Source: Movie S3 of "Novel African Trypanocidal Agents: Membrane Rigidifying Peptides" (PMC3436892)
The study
The authors add small hydrophobic peptides (SHP), derived from apolipoproteins, to African trypanosomes. They vary the charged amino acids of the peptides and test the effects on parasite survival, plasma membrane properties and cell movement.

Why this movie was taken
It is one of a set of example movies used for motility scoring; others show an untreated cell, a cell given a different peptide, and a different time after adding the same peptide. Here live bloodstream-form Trypanosoma brucei brucei are filmed about 30 s after addition of 40 µM SHP-3ΔR, a version of SHP-3 in which the leucine at position -5 from the C-terminus is replaced by arginine. Single panel, DIC (transmitted light) at 63×, no fluorescent marker; light and dark shading is optical contrast, not a stain. Cells were in HMI 9 medium with 10 % serum at 37°C. Acquisition time was 100 ms; the exact frame interval is not stated. No clock or scale bar is visible in the frames supplied; 50 frames.

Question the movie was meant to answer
How does a bloodstream-form trypanosome move shortly after this peptide is added, and does its movement or shape change during the clip?

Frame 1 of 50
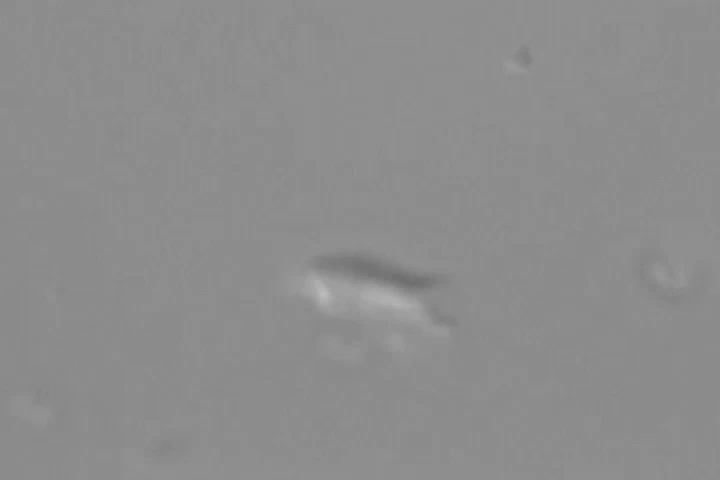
This is a bloodstream-form trypanosome, a single motile cell held in an elongated shape by a corset of microtubules beneath its plasma membrane. Its one flagellum emerges from a pocket near the posterior end, runs attached along the body and extends past the anterior tip. In untreated cells, waves started mainly at that tip travel back toward the base, bending and rotating the body and pulling the cell forward, flagellar tip first. A dense coat of GPI-anchored VSG covers the membrane, and swimming also helps sweep bound antibody toward the pocket for uptake.

The experiment asks whether a hydrophobic peptide carrying an added arginine disturbs this machinery. Such a peptide could insert into the membrane and alter its mechanics, or harm the cell in ways that starve the flagellar dynein motors of ATP.

About 30 s after addition, the cell is still elongated, with no obvious ballooning or lysis. One end is blunt, and the other narrows into a thin extension, probably the anterior end with its free flagellum. The flagellum along the body is not resolved, and faint structures beside the cell could be out-of-focus flagellum or separate material. One frame cannot show whether the flagellum is beating, so motility remains open.

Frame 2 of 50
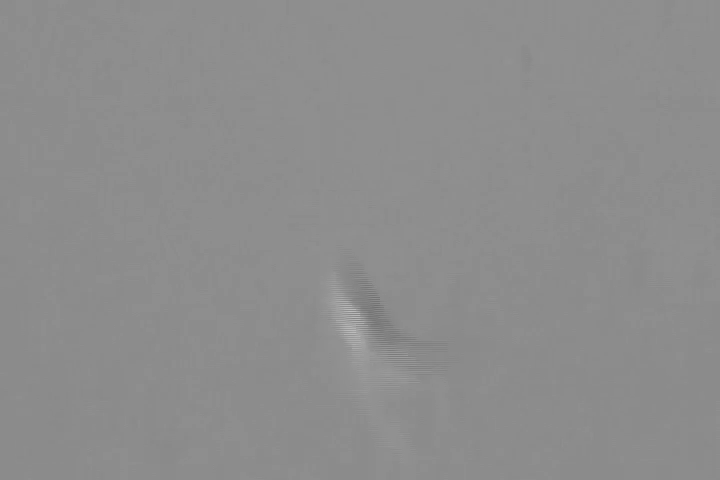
The trypanosome is actively moving: between the two frames its body has swung to a much steeper angle and bent sharply toward the narrow end. A drifting, lifeless cell might turn slowly, but a new bend in the stiff, microtubule-lined body points to force from the attached flagellum.

So about 30 s after SHP-3ΔR addition, axonemal dyneins probably still have ATP, and any peptide in the membrane has not stopped the beat. The body remains slender, without visible swelling. The neighbouring particles fade or leave view at the same moment, so the whole field is moving; that slide explains the offset image lines, which say nothing about flagellar speed, but it would not readily bend the body. One step cannot separate forward swimming from tumbling in place, and the faint trailing streak may be flagellum or motion blur.

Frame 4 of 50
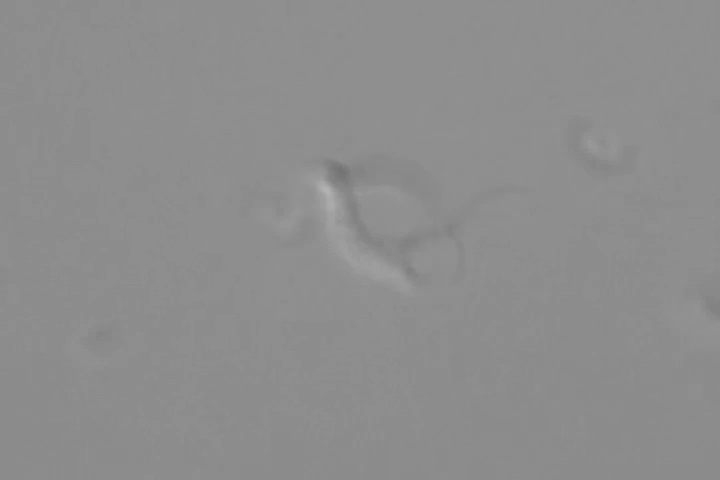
The trypanosome keeps changing shape and has also travelled, so its flagellum is probably giving thrust as well as bending the body. The body goes from a sharp kink near the narrow end to a broad arc. The surrounding particles then return in the arrangement they had in frame 1, and relative to them the cell has advanced by about 0.4 of a body length since then, toward its narrow end. A thin filament reaches well beyond the narrow half and curves at its far end. It is probably the free anterior flagellum, leading the cell.

Behind the filament, faint arcs and a small ring cross the body and one another as if transparent. Bloodstream forms in other work beat about 18 times a second (PMC3499580), so a 100 ms exposure would span nearly two beats and could record one thin anterior half in several positions. That is a simpler source for the arcs than a second flagellum or a neighbouring cell, although a dividing cell is not excluded.

The body's sharp rear half appears when the field stops sliding, so it need not mean that the beat has paused. It shows no obvious swelling.

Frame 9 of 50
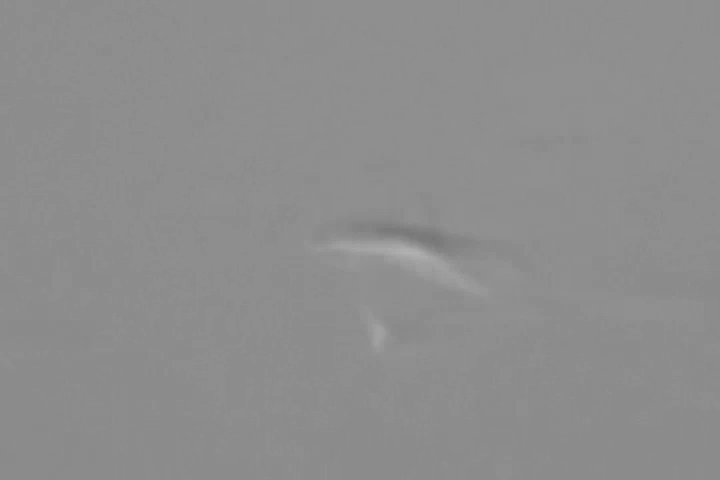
The trypanosome is swimming as well as bending. For the first few frames the nearby particles hold still while the whole cell advances about half a body length toward the side where the filament lies. Its blunt end trails, as expected for a flagellum that pulls the cell tip first. The filament's outer part then drops from view, and the body folds abruptly from a gentle arc into a deep hook before opening into a shallow bow. Such quick bending and recoil suggests that dynein-driven flagellar bends still deform a flexible, elastic microtubule corset, with no sign that the peptide has stiffened the cell into a rod.

The faint arc keeps joining the body at its ends as the cell moves, so it belongs to this cell. It is probably the same body caught in another phase of its beat within the exposure; a looped flagellum or a second daughter remains possible. The small bright piece beside the body at the end could be a brief position of one tip.

Afterwards the particles smear sideways, so the field itself moved; the last displacement cannot be read as swimming.

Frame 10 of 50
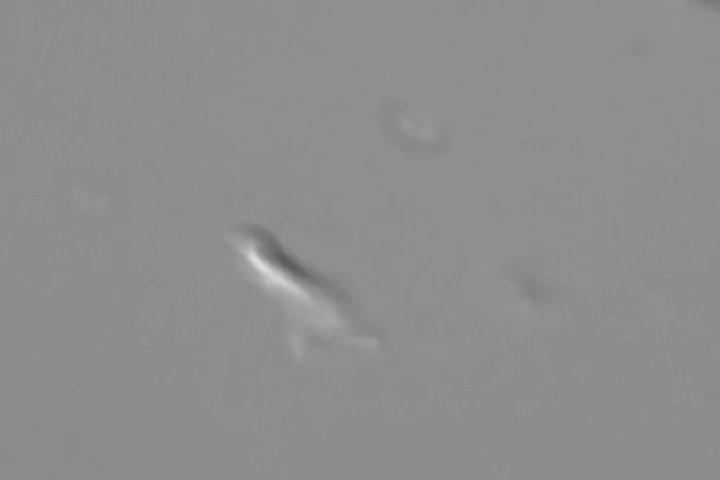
The trypanosome has straightened and swung to a steeper angle in a single step, so its flagellum is probably still flexing the body. The shallow bow gives way to a nearly straight rod with a slight bend at its upper end. The rod's light and dark edges are the strongest so far, as expected if most of the body stayed in one place through the exposure instead of spreading its image over a beat. The other half broadens and fades, so that end was probably sweeping or tilted out of focus. The broadening is therefore weak evidence for peptide-induced swelling.

The small bright piece that lay apart from the body now appears joined to the faded end, which forks into two short projections. This strengthens the idea that it belongs to the same cell. The fork could be the beating anterior end recorded in two positions, or the two tips of a dividing trypanosome.

Surrounding particles are sharp again in a reframed field, so the cell's sideways shift cannot be counted as swimming in this step. The change in shape is the safer sign of activity.

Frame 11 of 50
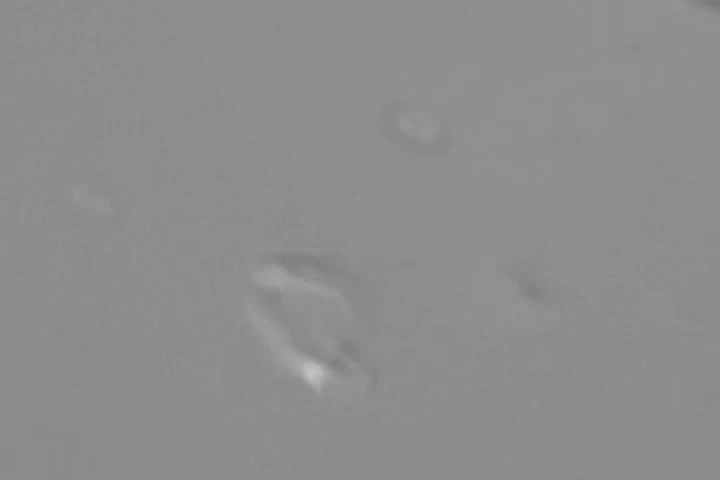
The trypanosome has abruptly opened from a nearly straight rod into a loose loop. Because the surrounding particles hold still, this change belongs to the cell rather than the field, and the cell has also moved by about a quarter of a body length. Such a large change within one step fits forceful flagellar bending combined with rolling, so the motor is probably still powered.

Two slender arms now enclose a background-grey gap: one arches from a blunt end, and the other runs to a bright, compact tip. The gap argues against one swollen cell. The arms are much weaker than the rod one frame earlier, and together they carry less contrast than it did. One body that divided its exposure between two bends would do exactly this; two full daughters should have added contrast. Defocus also weakens an image, so a hairpin fold or a dividing pair is less likely but not excluded.

One step cannot show directed swimming.

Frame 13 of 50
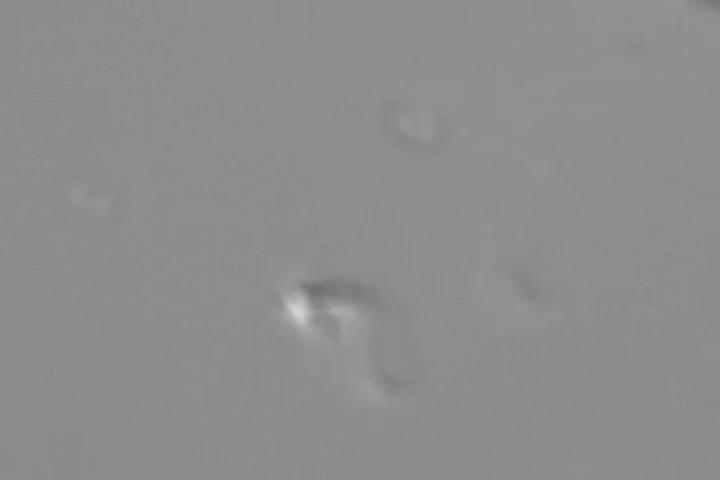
The trypanosome is closing its loop while rolling or tilting, so its flagellum is probably still working against the elastic body. The surrounding particles stay put, so the reshaping belongs to the cell. First the gap beside the blunt end closes and the two arms meet at an apex. One step later the apex has moved inward and the arm that led to the bright tip has faded or shortened, while the other curves down to a faint end.

Arms that share an apex could be one bent body recorded at two moments of its beat, with the steadier posterior end in common. One sharply folded body, or two daughters, could look similar. In dividing bloodstream forms, late daughters typically stay joined posterior to posterior (PMC4159584).

Brightness leaves the far tip and appears at the apex, which probably reflects tilt and focus rather than local swelling. The cell shifts only slightly over this short interval.

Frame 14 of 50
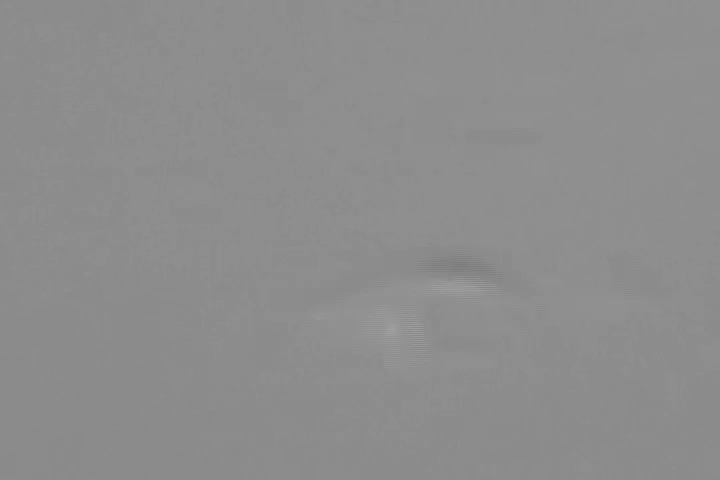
The trypanosome's own motion can't be read from this step, because the whole field is moving. The nearby particles smear sideways or fade, and the cell is displaced in the same direction by a broadly similar amount, so most of this jump is probably not swimming. The loss of contrast likewise fits motion blur, perhaps with a focus change, and is not evidence that the peptide has lysed the cell.

The cell may still have changed shape. A long, shallow arc now spans its upper side, where a tightly folded apex was, and a faint second part hangs beneath it. If real, this would be another unfolding driven by the flagellum and by elastic recoil of the microtubule corset. However, smearing along the direction of travel could flatten and lengthen a bent body on its own. The two parts could also be one beating cell recorded at two moments, so this view says nothing firm about a folded cell or joined daughters.

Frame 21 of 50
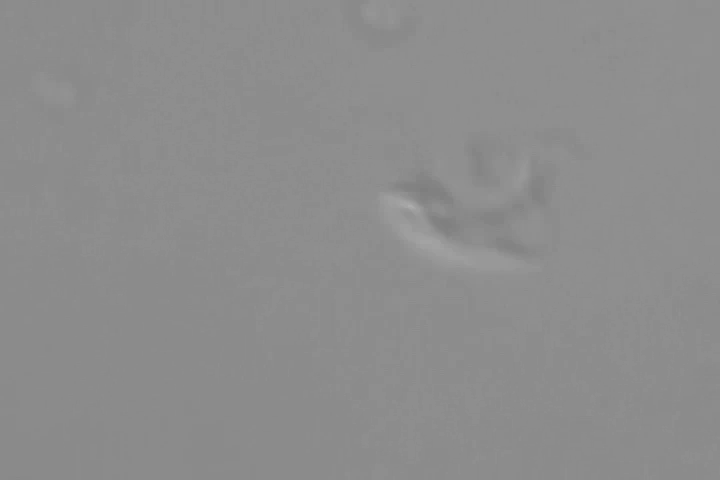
The trypanosome reverses its bend and keeps travelling, so its flagellum is probably still delivering strong, alternating force. Once the field settles, the cell is a tight arch around a gap, so frame 14's shallow arc was probably mostly motion smear. The cell then passes through a twisted, partly closed loop and opens into a bowl curved the opposite way. Opposite bends travelling along the axoneme could do this. So could a half-roll of a bent cell, and the changing focus along its length suggests some rotation.

The cell moves about a third of a body length while the particles hold still, and roughly 0.8 of a body length over the interval, with its blunt end trailing. This is progressive swimming with a large body wave, not tumbling in place. Its thin end meets a loose particle in its path, so part of the dark spur beside that end is the particle.

The bowl narrows to a compact spindle and reopens, showing that the microtubule corset remains flexible. The faint second arc is probably another phase of the beat, though a looped flagellum or second daughter is possible. The final upward jump is mostly field movement. There is no clear swelling or lysis.

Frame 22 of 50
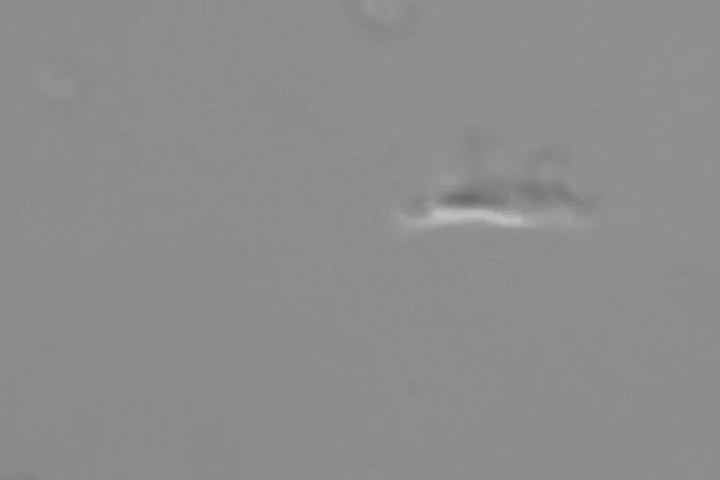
The trypanosome flattens from its bowl into an almost straight body in one step. The two nearby particles barely move, so the cell itself straightened. Its lower edge keeps a shallow double curve, rising in the middle and dipping toward either end, as expected if the axoneme holds small opposing bends; one view cannot give a travel direction for the wave. Release of the deep bend probably combines continued dynein activity with elastic recoil of the microtubule corset, although a roll that turns the curve edge-on could also flatten it.

The fainter arc has collapsed toward the body, leaving soft dark patches and a small ring-like shape along one side. The patch nearer the blunt end is the loose particle the cell has just reached, now lying alongside it. The ring-like shape, nearer the thin end, is probably flagellum in a brief loop, and is too defocused to call a membrane bleb. The sharper contrast fits a body that stayed in one place through most of the exposure, and is no sign of a membrane change. The cell gains about a fifth of a body length, continuing its earlier heading.

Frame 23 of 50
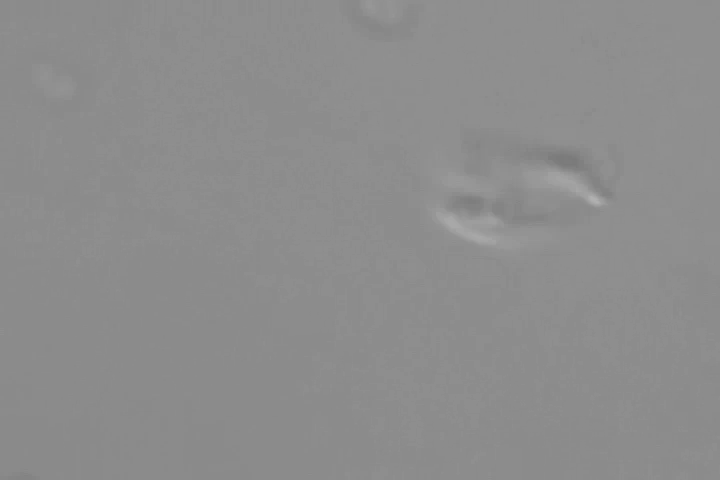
The trypanosome has opened again from a nearly straight profile into a lens-shaped loop, while both nearby particles hold still, so the change belongs to the cell. Two slender arcs now bow away from each other: one forms the lower side, and the other arches over the opposite end to a bright, narrow tip. The overall span shortens only slightly. One body swept from one bend to the opposite bend during the exposure would leave such a lens, with both arcs close to full body length and weaker than the rod before it. A roll that turns a looped cell more face-on is an alternative.

The gap between the arcs is mostly background grey, which argues against one swollen body. The two arcs together carry less contrast than the single rod, so two full daughters are a poorer fit; a fold or defocused pair cannot be ruled out. The dark patch at the rear of the upper arc is partly the loose particle alongside the cell. Taken alone, this step adds only a small shift in the direction the cell has been going.

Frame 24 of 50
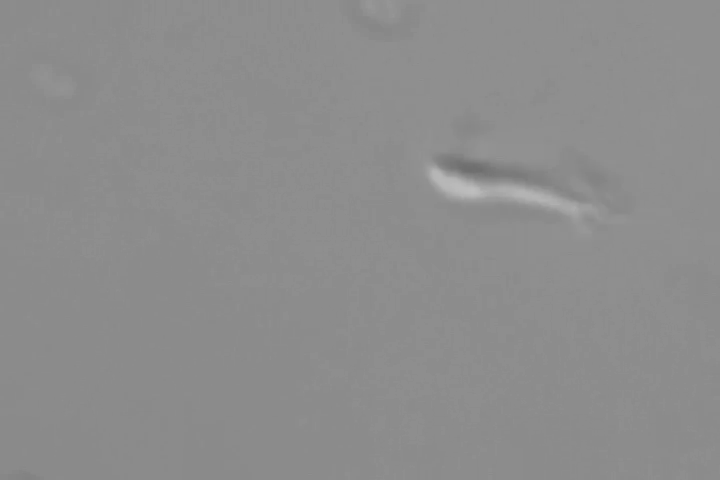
The trypanosome has closed its lens-shaped loop into one slender body with a shallow double curve, while the nearby particles stay put. Straight, looped and straight again in three consecutive frames suggests repeated flagellar bending with body rolling, rather than slow relaxation.

The straight body spans little more than the loop did. Unfolding a hairpin should have lengthened it greatly, so the loop was probably one body recorded in two bends, or a view of overlapping arms. Contrast also rises again now that a single outline is left, which favours the first.

The blunt, thicker end is probably posterior. The opposite end tapers into a faint fork and filament, perhaps free flagellum caught in two positions. The cell barely advances in this step. Beside it, the loose particle lies about a fifth of a body length from the place it held before the cell reached it, shifted rearward and sideways, while two other particles have kept their spacing. The beating cell has probably pushed it aside, either directly or through the fluid. The sharp, slender outline shows no swelling or lysis.

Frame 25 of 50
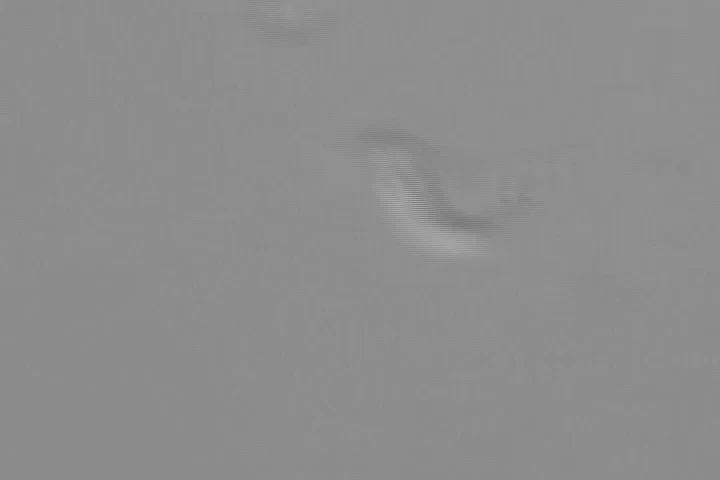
The trypanosome has bent again, from a nearly straight body into a crescent, so its flagellum is probably still driving it. The whole field slides sideways in this step, and the remaining nearby particle moves about as far as the cell, so little of the displacement can be swimming. That slide is mostly sideways, though, and would not by itself steepen the body and curve its tapered half around. Dynein-driven bending of the axoneme could do this, as could a roll that turns an already curved cell more face-on.

A faint trace continues the curve beyond the thick part of the body, and may be the thin anterior end or free flagellum sweeping upward out of focus. The doubled edges along the blunt half are offset between alternate image lines, so they are one moving body recorded twice, not evidence for two daughters. The softened outline comes from the same motion and gives no sign of swelling or lysis.

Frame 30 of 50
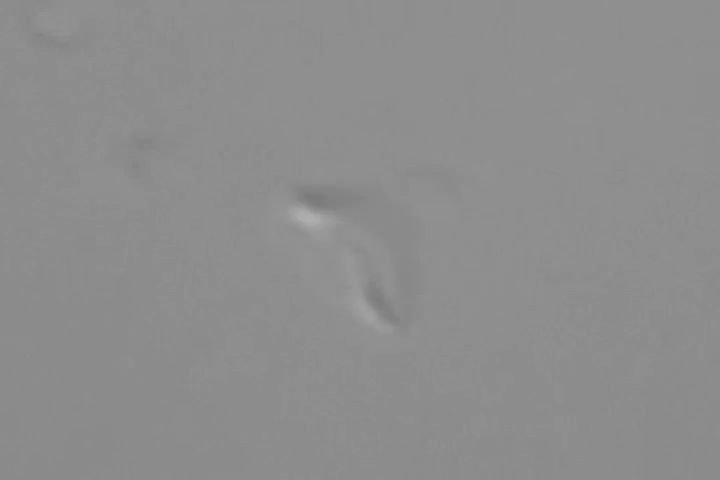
The trypanosome keeps travelling while it bends. Measured against the nearby particles, it moves about three quarters of a body length over the interval, with the filament-bearing end leading and the blunt end trailing. The particles hold still during the middle of this advance, so field drift cannot explain it. The pace and the general heading match the stretch before, so the beat is still generating steady net thrust, flagellar tip first.

The body passes from crescent to lens-shaped loop, back to a slender bend, through a wider loop and into an arch curved the opposite way. That fits alternating flagellar bends with rolling.

When the rear half is sharp and slender, the leading side splits into a tapering tip and a long curved filament. A quiet posterior with a fast-sweeping anterior would give this: one part sharp, the other recorded in two positions. Two anterior ends of a dividing cell could look alike, but late-dividing cells with opposed flagella tumble in other work (PMC3499580), whereas this one advances. The arch's faded middle is probably blurred or out of focus, and swelling is not evident.

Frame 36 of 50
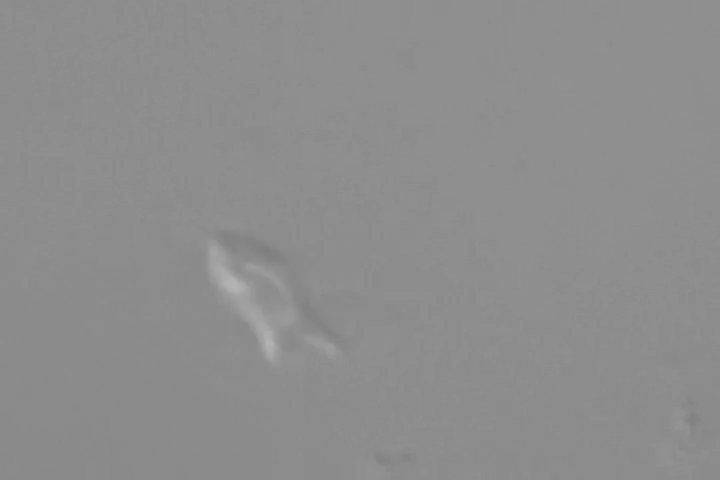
The trypanosome keeps bending vigorously and is still moving along its course. While the particles hold still, the leading end curls into a thin hook as a fine filament appears near the trailing end. A stouter arm then stands in the filament's place, meeting the rest of the cell at a Y-shaped junction. It is probably the posterior end recorded in a second position, since it becomes as stout as the body; a second daughter rotating into view is the alternative.

During this stretch the cell shifts by about a third of its span toward the hooked end, in line with its earlier travel. Because the hooked end is thin and the stout end trails, this is still compatible with flagellum-first swimming.

The field then slides, so later displacement cannot be measured. The cell next appears long and straight with a detached-looking piece alongside, then as two arms joined at one end with separate tips at the other. The fork fits a shared posterior with the anterior end caught in two places, and partly divided daughters remain possible. The broad outline encloses grey gaps, so it does not indicate swelling.

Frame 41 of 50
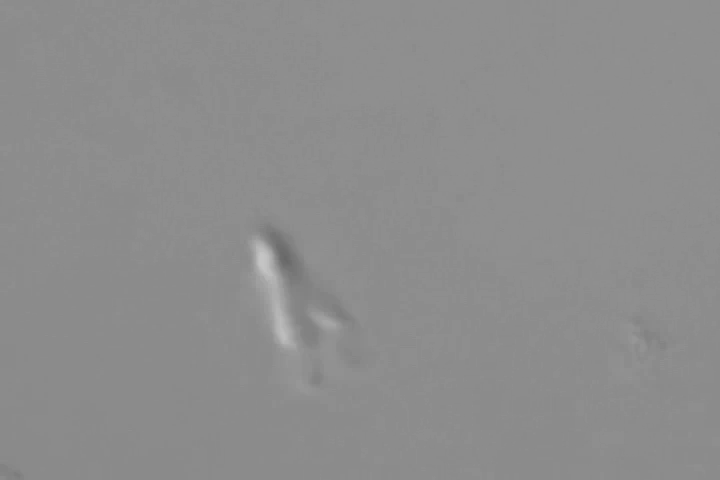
The trypanosome is still bending fast and making headway. It curls into one smooth crescent whose thin end continues into a wavy filament, probably the free anterior flagellum, while the particles barely move. One frame later, three faint limbs spread from it, crossing like transparent outlines. A single body caught in several positions during one exposure is the simplest explanation, because a whole crescent was visible just before. Two overlapping daughters could also look this way.

The field then slides. Two particles keep the same spacing and orientation through this slide, and against them the cell gains over half its span from start to end, toward the side where the filament had pointed and obliquely downward from it. That supports flagellum-first travel.

With the field steady again, the blunt-looking upper end snaps from a sharp sideways hook back into line, so the microtubule corset is still flexible and the motor probably powered. The bright arm and short side arm remain slender, without evident swelling; the faint scraps below may be flagellum in brief positions.

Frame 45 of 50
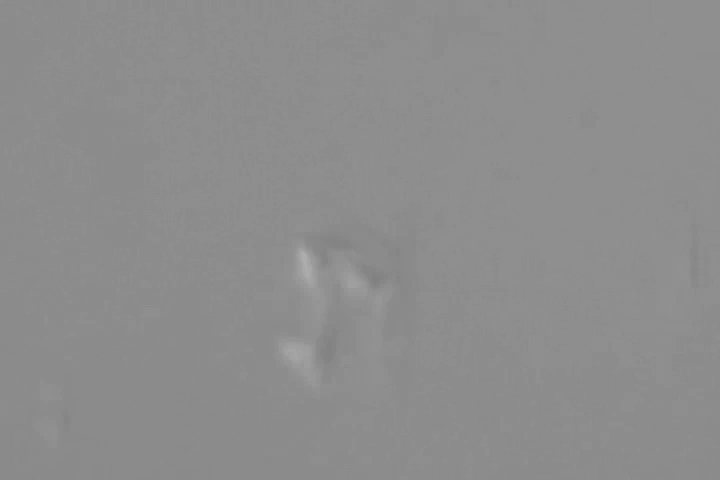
The trypanosome is probably rolling as its flagellum keeps bending it. While the nearby particles hold still, the long bright arm gives way to a faint arc, and the side-arm side sharpens into a sinuous body with a thin, curved tip. One frame later that tip shortens and the arc brightens, closing a loop. Opposite bends along the body fit dynein-driven waves in the attached flagellum. The swap in strength fits a body dwelling first in one bend and then in the other, or limbs rotating through focus.

During these steady frames the cell advances about a quarter of a body length in the direction it was already going, so the writhing still carries it forward. The whole field then jumps and smears the cell. It is last seen as a pale arch with two limbs around a gap and a bright piece at one end, while its particles are still drawn out.

The recurring two-limbed outline does not require two bodies, since repeated beats would leave it in exposure after exposure. A folded or dividing cell remains possible. The pallor is at least partly motion blur and does not establish lysis or swelling.

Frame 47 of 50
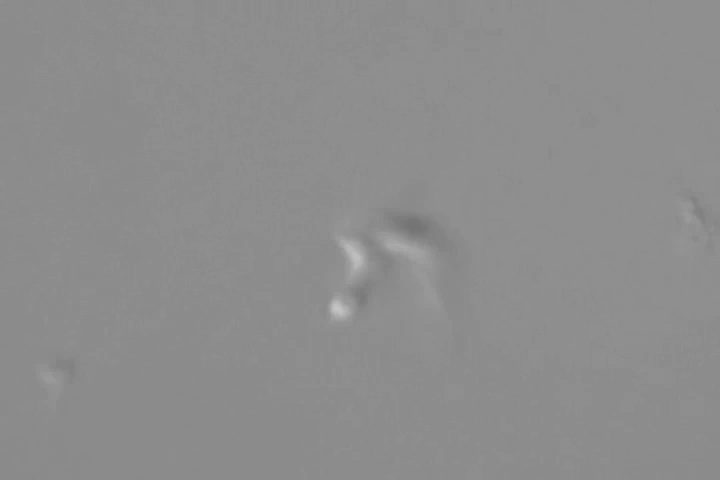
The trypanosome is still writhing. As the field comes to rest it curls into a tight ring-like shape, then in the next step, with both flanking particles still, it redraws itself as an arch with a faint, tapering limb trailing from one side. The flagellum is therefore probably still bending and rolling the body, so I see no sign that the peptide has stopped the motor.

On the other side, the bright angled piece becomes a compact round spot while the adjoining limb curves. A bent end turning to point along the line of sight would do this. A membrane bleb is possible, but the spot is no larger than the piece it replaces, so rounding or swelling is not shown.

The cell shifts toward the tapering limb by only a small part of its span, which is too little to call swimming from one step. The tapering limb is much fainter than the bright pieces, as expected for a thin anterior end that sweeps quickly through the exposure, though a folded or dividing cell is not excluded.

